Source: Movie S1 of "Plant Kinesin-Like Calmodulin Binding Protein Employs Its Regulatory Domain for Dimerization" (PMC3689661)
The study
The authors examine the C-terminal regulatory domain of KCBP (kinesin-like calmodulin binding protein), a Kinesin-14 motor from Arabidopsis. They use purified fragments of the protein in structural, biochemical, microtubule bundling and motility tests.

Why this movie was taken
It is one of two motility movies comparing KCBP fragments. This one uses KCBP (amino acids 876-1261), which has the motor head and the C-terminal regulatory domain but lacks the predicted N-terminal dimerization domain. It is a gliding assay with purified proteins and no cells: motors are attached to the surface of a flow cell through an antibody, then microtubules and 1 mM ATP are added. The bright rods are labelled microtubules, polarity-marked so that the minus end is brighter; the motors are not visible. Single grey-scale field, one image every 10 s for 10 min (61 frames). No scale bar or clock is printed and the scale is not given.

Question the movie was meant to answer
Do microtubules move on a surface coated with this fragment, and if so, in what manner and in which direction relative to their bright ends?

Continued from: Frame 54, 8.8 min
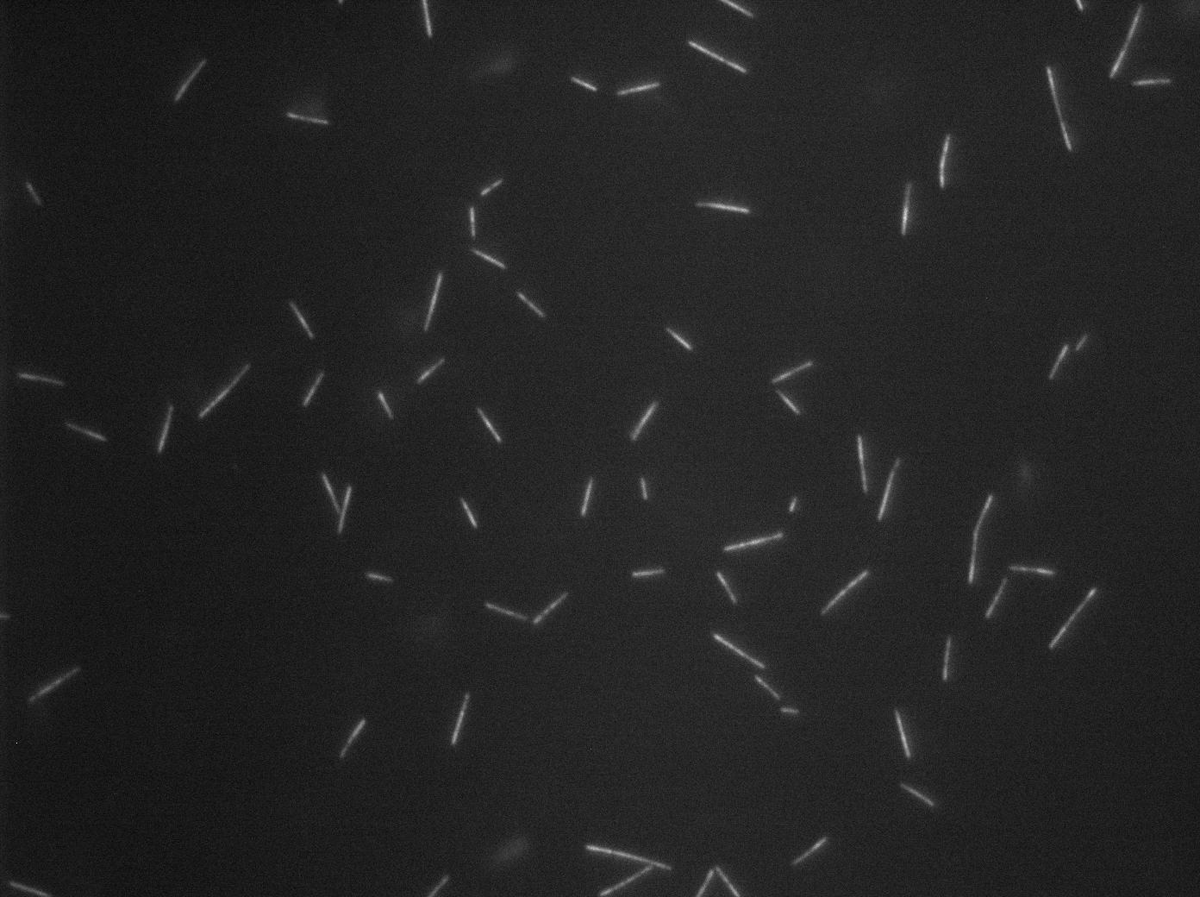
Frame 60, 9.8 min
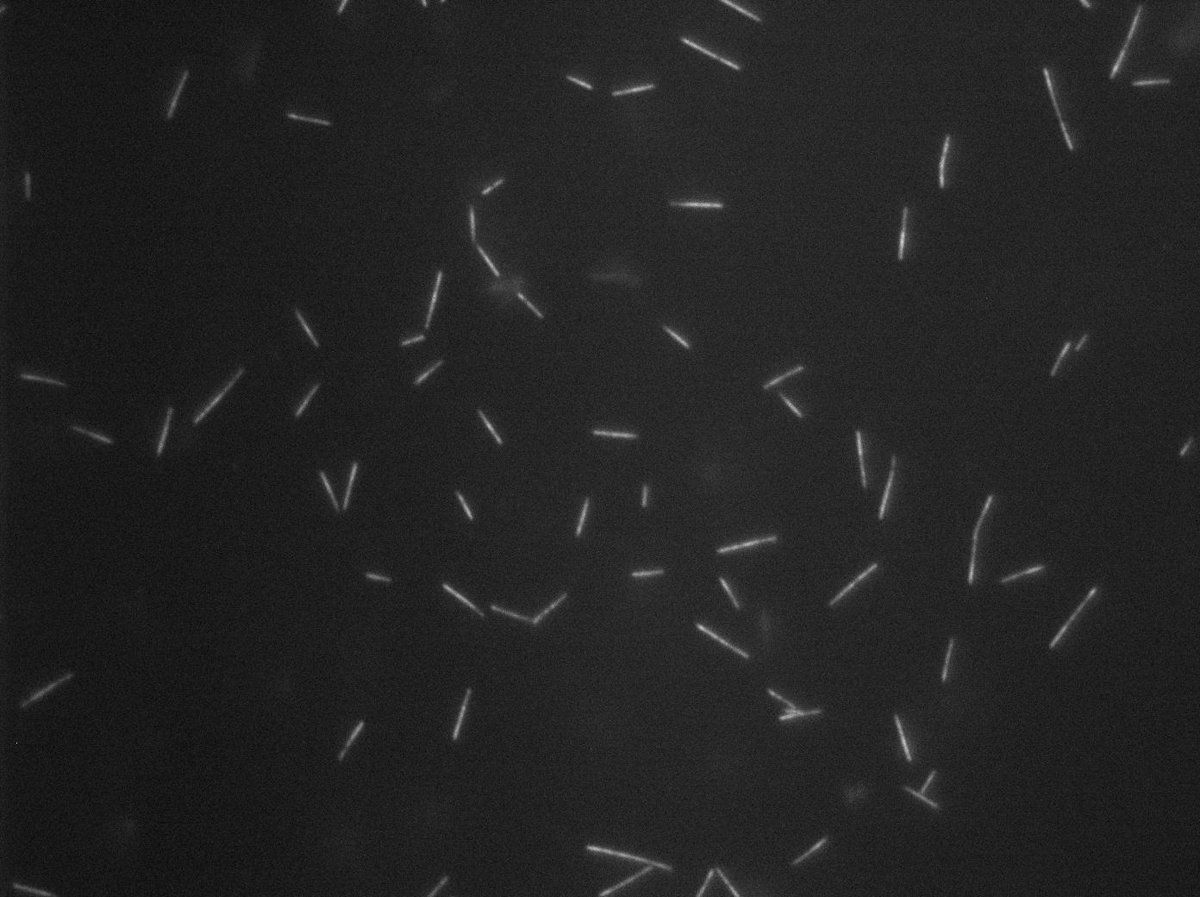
The heads still hold microtubules by few, exchangeable grips, shown most clearly by one central filament that swings roughly 60° by 9.2 min and then keeps its new angle. It probably pivoted on one attachment before more heads pinned it. Another, at lower right, swings toward horizontal and is gone by 9.5 min, as if its last tether failed.

Two filaments slide over two-fifths of their lengths by 9.5 min, then both stall. The horizontal one in the upper middle moves with its brighter end trailing, but this undoes and overshoots an earlier slide the other way. The bright upright one at right, with one backward slip, moves with its brighter end leading. The filament that had slid out across the top edge slides back in by 9.2 min, so that departure was not steady drive either. The right arm of the small left-hand V moves by about half its length, mostly in the last 20 s, and leaves its neighbour. Returns and opposite polarities favour diffusion, though a weak motor bias remains possible.

Capture continues: a short filament lands left of centre by 9.2 min, and a longer one at lower left at 9.8 min, while several tiny ones bind only briefly. Crossing contacts at lower right stay angled, again showing no bundling.

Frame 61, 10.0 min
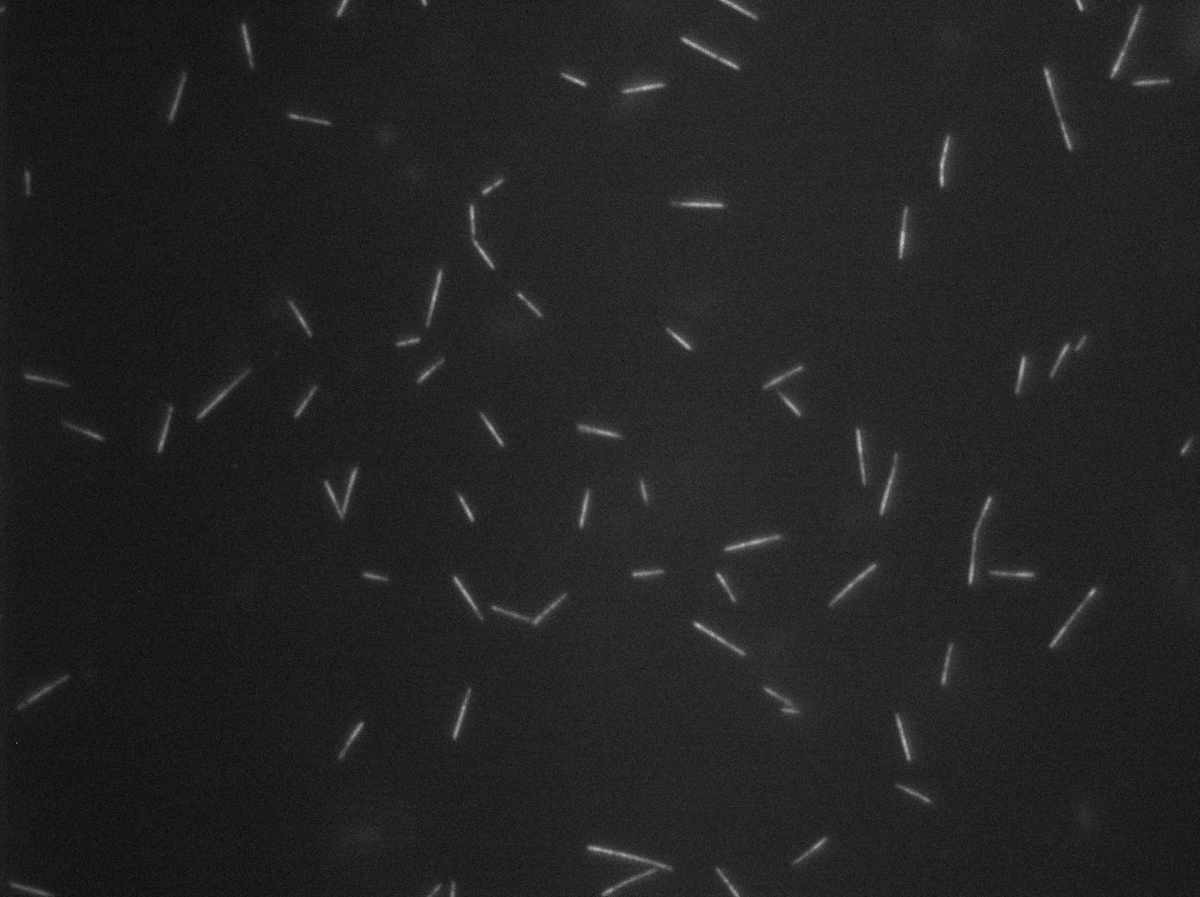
The motor layer ends the movie as it has behaved throughout, capturing and releasing microtubules without driving them in common, steady gliding. The blur at upper left becomes a sharp filament, a clear landing, and another appears beside the far-right pair. Release is equally clear at lower right: the upright member of one crossing contact detaches, as does the longer member of the other. Such loss within 10 s confirms that these contacts were not stable cross-links.

Few-tether pivoting also continues. The filament beside the bent one swings to horizontal, and another left of the below-centre V turns about its lower end. The central horizontal filament slips about a third of its length while tilting.

Over 10 min, attached microtubules rose roughly threefold, so binding is robust. Movement stayed uneven and often reversing. More than half of the filaments tracked carry a readable brighter end, and their larger slips ran toward it about as often as away from it, so no directed transport showed. Heads lacking the dimerization domain probably grip briefly and independently; diffusion explains most slips, and any motor bias must be weak.

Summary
Surface-held KCBP heads capture microtubules from solution and hold them through what appear to be few, exchangeable attachments. Blurred filaments sharpen as they land, and sharply focused microtubules rise from just over twenty at 0.0 min to nearly seventy at 10.0 min. Release continues: tiny fragments often leave within 10-20 s, and established filaments sometimes detach (3.5, 5.8 and 10.0 min).

Attached filaments pivot, pause and slip mainly along their own axes, without common, steady gliding. The below-centre filament slides out by about 5.8 min, waits some 40 s and is back by 6.7 min. Others progress for several frames, then stall or return. Neighbours move in different directions, and the field itself does not drift, so neither flow nor stage drift explains these slips.

Successive slips tend to cancel: a filament's mean squared displacement grows only about 3.4-fold when the time is lengthened tenfold. Confined thermal sliding on weakly bound heads explains this best, with at most a small motor bias. Whether heads act singly is not shown, because the regulatory domain might itself pair them. Touching filaments usually kept their angles or separated, and no bundle formed.

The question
Microtubules on this fragment do move, but by irregular, reversing lengthwise slips, pivots and stalls, not by gliding. The below-centre filament's return (5.3-6.7 min) and the bright upright filament's excursion and return (6.7-7.2 min) show this best. Runs that looked like progress also reversed: the long top filament slid out and was back by 6.7 min before moving again, and the horizontal upper-middle one's slide to 9.5 min undid an earlier move the other way.

They have no preferred direction relative to their bright ends. A brighter end is readable on 28 of 50 tracked filaments, and the larger slips split evenly, 215 toward it and 225 away. The companion movie of the other KCBP comparison shows that such an assay can report direction: there the same measurement finds 118 of 121 larger slips running with the brighter end trailing, as minus-end-directed motors would produce, and many filaments glide steadily. Any bias here is therefore weak. Lack of dimerization need not by itself abolish gliding, since N-terminally anchored single-headed fragments of three other Kinesin-14s glide microtubules with dim plus ends leading, and C-terminal anchoring reverses them (PMC9474454). Without an ATP-free control, active stepping remains unproven.

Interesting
1. Microtubules slide back and forth along their axes without detaching, and some, such as the bright upright one, hop repeatedly between the same two positions. The heads may hold them through a weak, diffusive state, perhaps helped by charged parts of the fragment, with a few firmer attachments limiting the travel. I am confident of the reversals, less so of the cause. Tracking displacement in ATP, ADP, AMPPNP and different salt would separate diffusion from drive.

2. Some filaments, including most of the upper-right group and a short one near the centre, barely moved for 10 min while others slid. A left-hand one stayed put for over 5 min and then slipped half its length in 10 s (8.3 min). They may be held by more heads, by inactive heads or by nonspecific sticking. I am confident of the difference, but not of its source. Varying motor density and imaging labelled motors or motor-free surfaces would test it.

3. A right-hand filament, bent from 7.3 min, keeps its bend to 10.0 min. Heads may pin it against its stiffness, or it may have a lattice defect or joined segments. The bend is clear, but its cause is a guess. Releasing the heads with high salt should straighten a pinned microtubule, while electron microscopy could reveal a defect.

